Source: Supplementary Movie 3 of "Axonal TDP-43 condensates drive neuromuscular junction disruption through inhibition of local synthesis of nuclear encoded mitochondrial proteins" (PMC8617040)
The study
The authors grow mouse motor neurons and primary mouse muscle cells in microfluidic chambers, where axons reach the muscles in a separate compartment, and test what neuromuscular junctions need to work.

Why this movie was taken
Wild-type motor neurons were infected with lentivirus encoding mito-Killer-Red, a mitochondria-targeted protein used to cause oxidative stress when illuminated. After about 12 days of co-culture, axons were irradiated with a 560 nm laser only where they contact muscle. This movie was taken 30 min after irradiation; its partner, Movie 2, before it. The label does not say which, so this rests on the caption and file order. Cells are loaded with Oregon Green BAPTA, a calcium dye that enters axons and muscle; the colours appear to be an intensity scale (brighter, more signal). Single panel, no scale bar. Stated timing: 500 frames, 60 ms apart, 30 s; this file has 166 frames and its clock ends at "45:00 ms", so real timing is uncertain.

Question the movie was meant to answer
Does calcium in the muscle cell change over time after this irradiation, and if so where and how often?

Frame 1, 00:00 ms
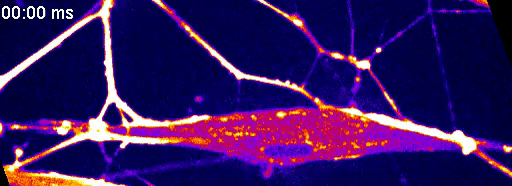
The system is a neuromuscular co-culture: one spindle-shaped muscle cell with motor axons running along both its edges and meeting at its tapered ends. An axon bundle from one end also leads to a second large cell at the edge of view, probably another muscle cell. Normally, an axonal spike opens presynaptic calcium channels, and acetylcholine released at the contact depolarises the muscle. Voltage sensors then trigger ryanodine receptors, so the sarcoplasmic reticulum floods the cell with calcium until SERCA pumps it back. Here mito-Killer-Red should have generated reactive oxygen species in axonal mitochondria near the muscle about 30 min earlier. In the partner movie before irradiation, this same cell fired at least 33 transients in 166 steps, never more than 13 steps apart, and 28 of them fell in the same step as one in the second cell. The test is whether that activity survives, though cultured myotubes can also fire without neurons (PMC5095645).

At this instant the muscle's cytoplasm has an intermediate, fairly even signal, compatible with rest, but one frame cannot separate rest from part of a transient. Bright specks along the long axis are probably dye trapped in organelles, and the dim oval is probably a nucleus. Several axons saturate the display, which could hide presynaptic calcium changes. The axons are continuous, but stand out more against the muscle than before irradiation, and rounded swellings near the muscle's ends are larger. That would suit raised axonal calcium and oxidative blebbing, though dye build-up or display scaling could also contribute.

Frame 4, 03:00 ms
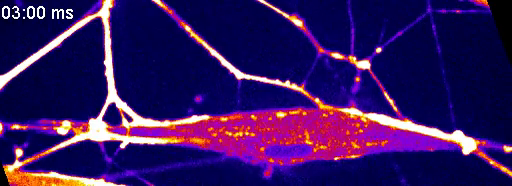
The muscle cell stays quiet over this interval, while the second cell at the edge of view, probably another muscle, fires. Oregon Green BAPTA in that neighbour rises by roughly a fifth at 01:00 and falls back by the next step, so excitable cells in the same dish are active and the dye reports it. The main cell's cytoplasm holds steady and its outline does not shorten. This favours rest over the middle of a transient, since SERCA uptake would normally pull a release event down within a fraction of a second. Before irradiation the two cells mostly fired in the same step, so one firing without the other may be a sign of lost common drive, but a single event and a silence of only about 0.2 to 0.5 s prove nothing yet.

The bright specks keep their positions and brightness, including the row along the cell edge and those beside the nucleus. That weakens the local-release idea, because sparks in muscle typically vanish within tens to hundreds of milliseconds, and supports dye held in organelles. The axons and their swellings also hold still, with no visible blebbing or breakage under way, though saturation could still hide presynaptic calcium entry.

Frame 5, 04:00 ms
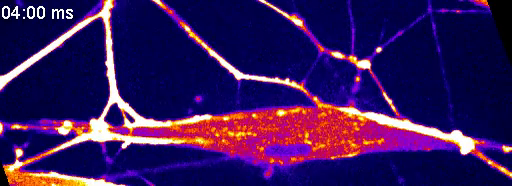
The muscle cell has now raised its cytosolic calcium. Oregon Green BAPTA brightens by nearly a fifth through the body in this one step. Most of both tapered ends gain a similar fraction, although the thinner one stays dim in absolute terms; only its far tip and the nucleus rise clearly less. The background and fine axons barely change, so this is not a general shift in illumination, and the neighbouring cell at the edge of view stays quiet. A near-simultaneous rise suits membrane depolarisation triggering reticulum release throughout the cell better than a slow wave from one contact, although the sampling could miss a fast spread.

The cell also shortens: specks on either side of the nucleus draw closer together, the nucleus becomes shorter, the axon junctions at both tapered ends are pulled inward, and an attached axon bows. That is probably calcium binding troponin and engaging myosin, and it argues against dye bleed-through.

So the earlier silence was only a gap between events, and the release machinery still works after irradiation. Whether an axon drove this is open: saturated axons hide presynaptic calcium, and the muscle could have fired spontaneously.

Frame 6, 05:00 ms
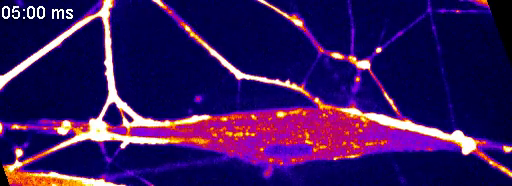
The muscle cell has now cleared the calcium it released. Oregon Green BAPTA falls across most of the cytoplasm in one step, probably about 60 to 180 ms, leaving the organelle specks standing out again. Hardly any of the rise remains, so the cell is essentially back at its resting level. The fall is broad rather than retreating from one end, as expected if SERCA pumps throughout the reticulum are refilling the store, helped by calcium buffers. A brief, cell-wide rise and fall supports a twitch-like transient over sustained calcium leak, and suggests that uptake still works after the irradiation.

The cell relaxes with it: the nucleus lengthens, specks at its two ends move apart, the axon junctions return outward, and the attached axon shifts back with the muscle surface. Probably calcium is leaving troponin, so cross-bridges release. The axons remain saturated and intact, so what triggered this event is still unknown; repeated transients would be needed to judge frequency.

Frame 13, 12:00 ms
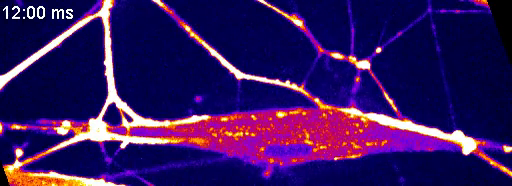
The muscle cell rests after its transient. Oregon Green BAPTA stays at the resting level reached at 05:00 throughout its cytoplasm, with no second rise. Uptake into the reticulum, with help from buffers, therefore appears to keep pace with any leak after the irradiation. The nucleus, the specks and the cell edge also hold still, so no new contraction is evident. The neighbouring cell, by contrast, fires again at 06:00, one step after the main cell recovered and five after its own last event.

The pause probably lasts about 0.4 to 1.3 s, longer than a twitch-like muscle cell usually needs to recover, but within the gaps this cell showed before irradiation (2 to 13 steps). The likelier limit is the lack of a new trigger, either axonal or spontaneous, though reduced excitability or a partly refilled store is possible. The axons remain continuous, and their saturation still hides any presynaptic activity.

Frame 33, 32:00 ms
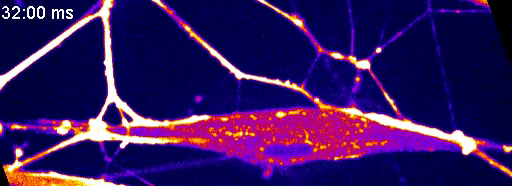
The muscle cell stays silent through this longer stretch, probably 1.2 to 3.6 s, while the neighbouring cell at the edge of view fires about six times. Oregon Green BAPTA in the main cell's cytoplasm shows no second transient and at most a drift too small to separate from flicker or dye bleaching. The muscle edge, nucleus and attached axons keep their positions, so no twitch is evident either.

A reticulum that cleared its last release so quickly has probably refilled by now, which makes a missing trigger more likely than an empty store. The silence has reached 28 steps, more than twice the longest gap this cell showed before irradiation, when it also fired mostly in step with its neighbour. The neighbour's continuing transients show that the culture is still excitable, so the loss seems specific to this cell or its inputs. Its axons may be firing rarely, or their spikes may fail to release enough acetylcholine; in mouse muscle, peroxide reduces acetylcholine release from motor terminals (PMC4594498). A drop in the muscle's own excitability or in coupling between the cells would look similar, and saturated axons cannot separate these.

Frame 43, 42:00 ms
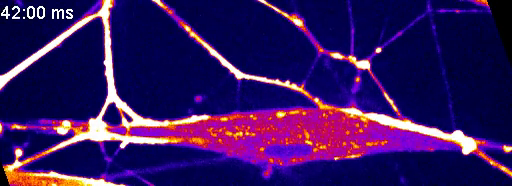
The muscle cell remains at rest, with no second calcium transient, while the neighbouring cell fires two smaller ones, at 35:00 and 39:00. Oregon Green BAPTA in the main cytoplasm varies by little more than frame-to-frame flicker, so the slight downward drift suspected earlier gains no clear support. The organelle specks, nucleus and cell edges hold their places, so there is no sign of a twitch.

This interval probably adds 0.6 to 1.8 s, making the silence since the transient 38 steps, roughly 2 to 7 s and about three times the longest gap before irradiation. In other muscle cells, oxidised ryanodine receptors can leak calcium and oxidised SERCA can pump poorly. The steady baseline gives no hint of growing overload here, as might be expected if mito-Killer-Red damage stayed mainly in the axons, although this dye reading is not calibrated.

Sparse triggering therefore remains the likeliest reading. The axons stay continuous, but intact structure does not show that they fire or release acetylcholine.

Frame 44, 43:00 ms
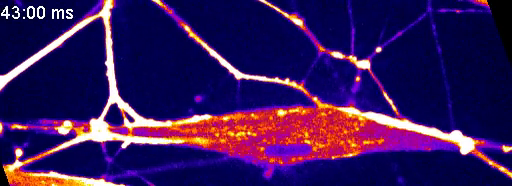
The muscle cell fires a second calcium transient, ending its long silence. Oregon Green BAPTA brightens by about a fifth across most of the cytoplasm within one step, the strongest rise so far, and most of both tapered ends takes part, while the far tip and the nucleus rise less and the background hardly changes. That again fits depolarisation triggering reticulum release cell-wide, with no visible starting point, though this sampling could miss a fast spread. The neighbouring cell does not fire in this step, unlike most shared events before irradiation.

The cell also shortens: the attached axons at its two ends are drawn inward, and organelle specks on both sides shift toward its middle. Calcium is therefore probably still engaging the contractile filaments.

Release on this scale means the reticulum had refilled, supporting a rare trigger rather than an empty store. The two transients are 39 steps, about 2 to 7 s, apart; before irradiation the cell fired about every 4 steps, so activity is clearly sparser, although two events cannot establish a rhythm. Axonal saturation still leaves nerve-driven and spontaneous firing indistinguishable.

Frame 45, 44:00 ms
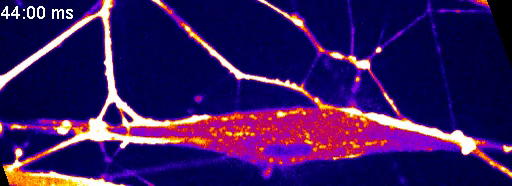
The muscle cell clears most of its second calcium release in one step, probably 60 to 180 ms, as the neighbouring cell fires a transient of its own. Oregon Green BAPTA in the main cell falls across most of the cytoplasm and the organelle specks stand out again, but about a quarter of the rise is still left, more than after the first event. The fall again shows no retreat from one end, consistent with SERCA and buffers acting throughout the cell. The larger remainder could simply mean that release began later within its sampled step. Before irradiation the same cell kept anywhere from almost none to over half of the rise at this point, so there is no sign of a large defect in calcium uptake, though a modest slowing could be missed.

The cell relaxes as calcium falls: the axon junctions at its two ends move back outward, and specks on either side of the middle spread apart. That probably reflects cross-bridges releasing and elastic recoil, and it supports the earlier reading of shortening.

The muscle has therefore completed two brief, cell-wide transients separated by a long silence. The neighbour firing one step later could be a chance overlap. The saturated axons still cannot show whether nerve or muscle started these events.

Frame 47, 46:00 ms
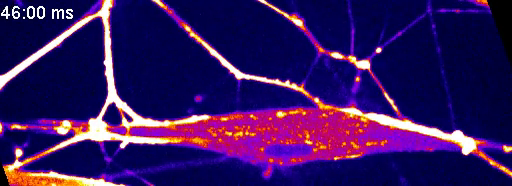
The muscle cell finishes clearing its second calcium release. Oregon Green BAPTA dims a little further across the cytoplasm in both steps, much less than in the fall just before, so recovery looks fast at first and then slow. The drop is small and near the flicker, but it goes the same way twice and is spread through the cell rather than confined to one end. The clearance at 44:00 was therefore probably large but not complete.

A slow tail is expected when SERCA has less calcium left to pump and buffers give theirs back. Oregon Green BAPTA binds calcium tightly, so the dye itself could also prolong it. The nucleus, organelle specks and axon attachments hold still, so relaxation seems already done, probably because contraction needs more calcium than this sensitive dye does to stay bright.

No third transient follows within these roughly 0.1 to 0.4 s, and the axons remain saturated and intact.

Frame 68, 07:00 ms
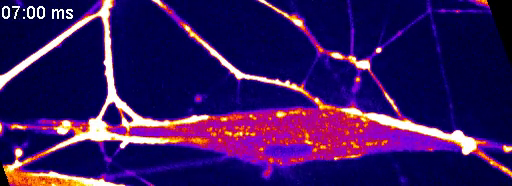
The muscle cell rests again after its second transient, while the neighbouring cell fires about five times. Oregon Green BAPTA in the main cell shows no third rise, and the nucleus, organelle specks and axon attachments hold still, so there is no twitch either. The cytoplasm dims at most very slightly, within flicker, so the slow tail suggested at 46:00 has probably run out and the reticulum holds its calcium without obvious leak.

The clock has simply wrapped past 59, so this interval probably lasts 1.3 to 3.8 s. Only 24 clock steps have passed since the second release, against 39 between the first two, so the silence is ordinary for this recording. It is still nearly twice the longest gap before irradiation, and the neighbour's firing shows that the quiet is not shared by the whole culture. Either the drive to this cell is reduced or the cell itself answers less often.

The axons remain continuous, with no new swelling or breakage where they contact the muscle. Any delayed structural damage from mito-Killer-Red is therefore not visibly progressing on this timescale, though silent loss of transmitter release remains possible.

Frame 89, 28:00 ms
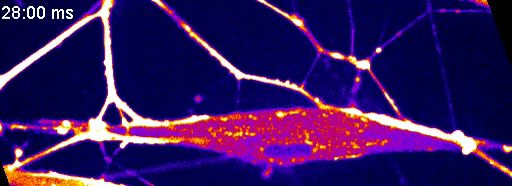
The muscle cell stays at rest, and its silence has now outlasted the gap between its first two releases: about 45 clock steps since the second, against 39 before. The neighbouring cell fires about six more times meanwhile. Oregon Green BAPTA in the main cell shows no third transient, and neither the cell edge nor the axon attachments are drawn inward. The cytoplasm no longer dims beyond flicker, so the slow clearance has probably ended at a steady balance of leak and uptake.

With no regular rhythm evident, occasional triggers seem likelier than a fixed pacemaker, but one overlong gap cannot show that activity is slowing further within this recording. Random spontaneous firing, sparse axonal spikes or failed acetylcholine release after oxidative stress could all produce it. The neighbour's transients no longer bring the main cell with them, so whatever tied the two together before irradiation, shared axons or coupling between the cells, is now rarely effective.

The axons remain continuous and without new swellings, while saturation still hides whether any of them fired.

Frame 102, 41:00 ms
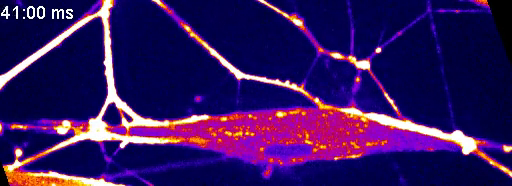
The muscle cell stays at rest, extending its silence to about 58 clock steps since the second release, probably 3.5 to 10 s, while the neighbouring cell fires three more times. Oregon Green BAPTA in the main cytoplasm shows no third transient. It dims at most marginally, which could be flicker or dye bleaching, and the nucleus, organelle specks and axon attachments show no twitch.

This still does not show that activity is fading during the recording. With only two events in roughly 100 steps, random triggering at that rate would leave a gap this long about one time in three. Progressive loss of acetylcholine release after the oxidative stress would look the same, as would a muscle that fires on its own only occasionally.

The steady cytoplasm shows no calcium overload building up, and the organelle specks persist unchanged, again supporting trapped dye rather than local release. One unsaturated axon stretch that meets the muscle has slowly brightened, by about 7% since the start. That could be calcium creeping up in the axon or dye-filled organelles moving in. The other axons remain intact but mostly saturated, so their firing stays hidden.

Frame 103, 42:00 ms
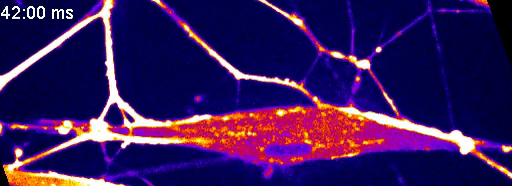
The muscle cell fires a third calcium transient, so its long silence was another gap and not a complete failure of activity. Oregon Green BAPTA brightens across most of the cytoplasm within one step, including most of both tapered ends, while the far tip and the nucleus rise less and the background barely changes. As in the earlier events, no contact lights up first, which fits depolarisation triggering reticulum release throughout the cell, although a fast spread could be missed. The neighbouring cell also brightens in this step, the first time the two coincide here; it fires so often that this may be chance.

The cell also twitches slightly. The axon junctions at both ends are pulled inward, and the nucleus becomes a little shorter, so calcium probably still engages the contractile filaments.

The gaps are now 39 and 59 clock steps, probably about 2 to 7 s and 3.5 to 10 s. Such uneven spacing suits occasional triggering better than a strict pacemaker, though two intervals cannot distinguish irregular firing from a slowing rhythm. The axons remain intact but saturated, so surviving transmission and spontaneous muscle firing are still both possible.

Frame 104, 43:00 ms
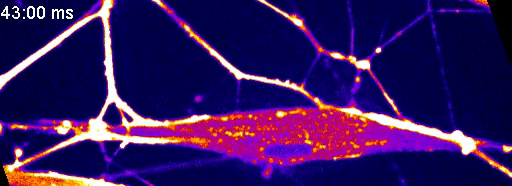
The muscle cell clears its third calcium release much as it did the first two. Oregon Green BAPTA falls across most of the cytoplasm within one clock step, leaving the organelle specks standing out, while the nucleus dims only slightly. The half beyond the nucleus stays somewhat brighter, but it was also brighter at the peak, so this need not mean slower uptake there. A small residue may remain, as after the second event.

The cell relaxes at the same time: the axon junction at one tapered end moves back outward, specks on that side move away from the nucleus, and the nucleus lengthens slightly. Cross-bridges are probably releasing as calcium leaves troponin.

Three similar recoveries suggest that SERCA and buffering remain dependable after the irradiation, with no sign of progressive slowing, although one step is too coarse to reveal a modest change. The axons stay intact and saturated, so the trigger remains unknown.

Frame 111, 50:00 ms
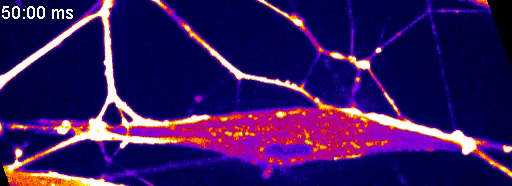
The muscle cell finishes clearing its third release and settles back to rest, while the neighbouring cell fires twice, at 45:00 and 49:00. Oregon Green BAPTA in the main cell dims a little more across the cytoplasm, mostly in the first step or two after 43:00, then levels off within flicker. This matches the fast-then-slow recovery after the second event: SERCA slows as free calcium runs low, while buffers, probably including the dye, give theirs back gradually.

The half beyond the nucleus remains slightly brighter even after the signal has levelled off. That makes slower uptake there less likely and suggests a thicker region or more dye.

The nucleus, organelle specks and axon attachments hold still, so relaxation was essentially complete by 43:00. No fourth transient follows in this probably 0.4 to 1.3 s, far shorter than the earlier gaps, so the silence says nothing about failing activity. The neighbour's two transients again pass without a response in this cell. The axons remain intact but saturated, leaving the trigger unresolved.

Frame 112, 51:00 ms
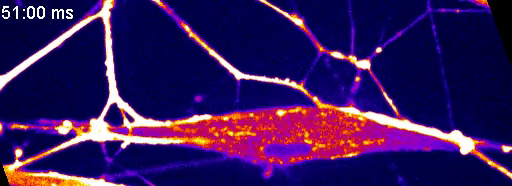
The muscle cell fires a fourth calcium transient, only 9 clock steps after the third, probably 0.5 to 1.6 s. Oregon Green BAPTA rises across most of the cytoplasm in one step, again with no contact leading, little change in the background, and a weaker gain in the nucleus and far tip than in the body and the rest of the tapered ends. The neighbouring cell is quiet in this step. The rise is the smallest of the four, but one sample may miss its peak, so a partly refilled store is possible without being shown.

The cell twitches too: organelle specks on both sides draw toward the middle, the nucleus shortens slightly, and the axon junctions at both ends are pulled inward.

With gaps of 39, 59 and now 9 steps, the slowing rhythm I left open looks unlikely; irregular triggering fits better. The reticulum can evidently recover enough for another cell-wide release in this time, so store refilling probably did not limit the longer silences. This is the only gap as short as those before irradiation. One unsaturated axon stretch touching the muscle does not clearly brighten, but other axons remain saturated, so nerve-driven and spontaneous firing are still indistinguishable.

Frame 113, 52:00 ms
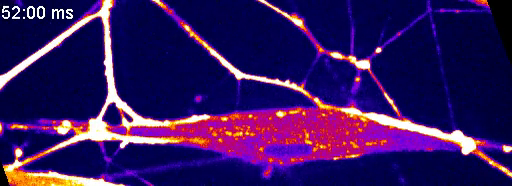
The muscle cell clears its fourth calcium release about as quickly as the others, although this one came soon after the third, and the neighbouring cell fires as it does so. Oregon Green BAPTA in the main cell falls across most of the cytoplasm in one step, including both sides of the nucleus, and the organelle specks stand out again. About a tenth of the rise remains. The short gap therefore has not visibly slowed uptake or made calcium pile up, which suggests that SERCA and buffers can handle closely spaced releases after the irradiation, though one step cannot reveal a modest slowing.

The cell relaxes together with this fall: the nucleus lengthens slightly, specks on either side move away from the middle, and the axon junctions at both ends shift back outward. Cross-bridges are probably releasing, with elastic recoil.

As after the second event, the neighbour's transient comes one step after the main cell's. With a neighbour this active, that can easily be chance. The unsaturated axon stretch touching the muscle shows no clear change, and the other axons stay intact but saturated, so the trigger is still unresolved.

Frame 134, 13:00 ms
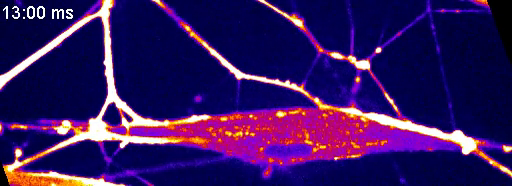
The muscle cell finishes clearing its fourth release and returns to rest, while the neighbouring cell fires about four times. Oregon Green BAPTA in the main cell dims slightly across the cytoplasm in the first few steps, then levels off within flicker. So the residue suspected at 52:00 was probably real but small, and two closely spaced releases left no lasting calcium build-up. The reticulum apparently takes its calcium back and holds it, as after the earlier events.

No fifth transient appears, and the nucleus, organelle specks and axon attachments hold still, so there is no twitch. About 22 clock steps, probably 1.3 to 4 s, have passed since the fourth release, more than twice the 9-step gap before it. The close pair therefore did not begin a sustained run at that spacing, which fits irregular triggering. This silence is shorter than the two long gaps here, yet already longer than any before irradiation, so the cell has not gone back to its former pace.

The axons remain continuous, without new swellings, but saturation still hides their firing. The unsaturated stretch meeting the muscle is now about a tenth brighter than at the start, and the same axon farther from the muscle about a tenth dimmer, so calcium or dye-bearing material is slowly redistributing along it.

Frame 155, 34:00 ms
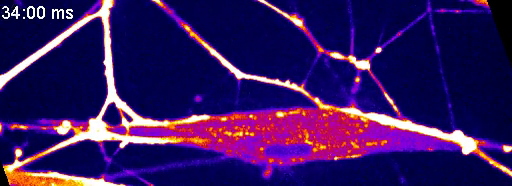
The muscle cell stays at rest, with no fifth calcium transient, while the neighbouring cell fires about six more. Oregon Green BAPTA dims at most marginally in the main cytoplasm, close to flicker; if real, that could be the last slow clearance or dye bleaching. The nucleus, organelle specks and axon attachments hold still, so no twitch is evident.

This silence has reached about 43 clock steps since the fourth release, probably 2.6 to 7.7 s. That is slightly longer than the first gap and still shorter than the 59-step one, so the cell is behaving within the irregular range it has already shown after irradiation, which is far slower than its pace before. The 9-step recovery makes an empty store an unlikely reason for the pause; a missing trigger remains the better guess, whether from axons firing rarely, acetylcholine release failing or slow spontaneous muscle activity.

The neighbour shows that excitation elsewhere in the culture continues without reaching this cell. The axons stay continuous and show no new swelling, but saturation still hides their firing.

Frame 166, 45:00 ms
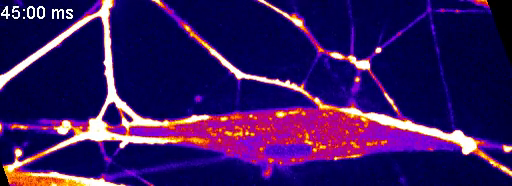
The muscle cell ends the recording at rest, 54 clock steps after its fourth release (probably 3.2 to 9.7 s), still within its longest gap of 59, while the neighbouring cell fires twice more. Oregon Green BAPTA in the main cytoplasm varies only within flicker, and the nucleus, organelle specks and axon attachments hold still, which suggests that leak and SERCA uptake are in balance. The unsaturated axon stretch meeting the muscle ends about 14% brighter than it began, and the same axon farther away about 15% dimmer.

Muscle calcium therefore does still change 30 min after irradiation: four brief, cell-wide transients in 166 steps, probably 10 to 30 s, irregularly spaced, each with a slight twitch and quick recovery. Release, uptake and contraction in the muscle evidently work. What has changed is how often they are called on: the same cell fired at least 33 times over as many steps before irradiation, while its neighbour fired about as often in both movies. That points to lost drive to this cell, as weakened presynaptic release would give, but saturated axons cannot show whether acetylcholine drove the remaining events, and reduced muscle excitability is not excluded. Receptor block would test nerve dependence.

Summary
Muscle calcium normally rises when axonal acetylcholine, or the muscle's own excitability, depolarises the membrane and opens ryanodine receptors. SERCA then returns calcium to the reticulum. This muscle cell, contacted by motor axons along its edges and ends, mostly rested at a steady Oregon Green BAPTA level. It fired four cell-wide transients: at clock 04:00, at 43:00, then after the first clock wrap at 42:00 and 51:00. The gaps were 39, 59 and 9 clock steps, each step 60 to 180 ms (180 if the file keeps every third of the stated 500 frames). Each rise, 12 to 21%, took one step, with no contact leading, and came with shortening that drew both ends inward. Three-quarters or more of the rise cleared by the next step as the cell relaxed; after the last three events a small residue faded more slowly. The cell then rested for 54 steps to the end (second wrap, 45:00). A second large cell at the edge of view, probably another muscle, fired about 40 transients over the same time. Axons stayed continuous, without new swellings, but many saturated the display, hiding presynaptic calcium.

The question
Yes, muscle calcium still changes, but rarely. It rises through the body and most of both tapered ends, less in the nucleus and far tip, four times in 166 frames (probably 10 to 30 s). The frames at 04:00, 43:00, second-pass 42:00 and 51:00 show the rises; 05:00, 44:00, second-pass 43:00 and 52:00 show the falls. In the partner movie before irradiation, the same cell fired at least 33 times in the same number of frames, never more than 13 steps apart. So activity in this cell fell about eightfold, while release size and clearance stayed within their earlier range. One cell before and after cannot prove that the irradiation caused this, and saturated axons cannot show whether transmitter release failed. In mouse muscle, peroxide does reduce acetylcholine release from motor terminals (PMC4594498). More cells, unilluminated controls and acetylcholine-receptor block would settle it.

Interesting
First, this cell and its neighbour came apart. Before irradiation 28 of its 33 transients fell in the same step as one in the neighbour, about three times the chance number; afterwards only one of four did, as chance would give, though the neighbour stayed about as active. An axon bundle runs between them, so a lost shared input is attractive (moderately sure of the uncoupling, less of its cause). Cultured myotubes can also be electrically coupled (PMC5095645), so lost coupling is an alternative. Stimulating the shared axons, with and without curare, would separate these.

Second, axons stood out more against the muscle than before irradiation, with larger rounded swellings near its ends. During this movie one unsaturated axon stretch meeting the muscle brightened by about 14% while the same axon farther away dimmed. Axonal calcium may be failing to be cleared, or dye-bearing organelles may be moving (low confidence). A ratiometric axonal sensor with mitochondria imaged alongside would tell.

Third, the cell fired after gaps of 59 and then 9 steps, yet the closely spaced release was still cell-wide and cleared quickly. Triggering, more than store refilling, probably sets the rate (moderately sure; only four events, and the close one was the smallest). Direct electrical stimulation of the muscle at set intervals after irradiation would test this.

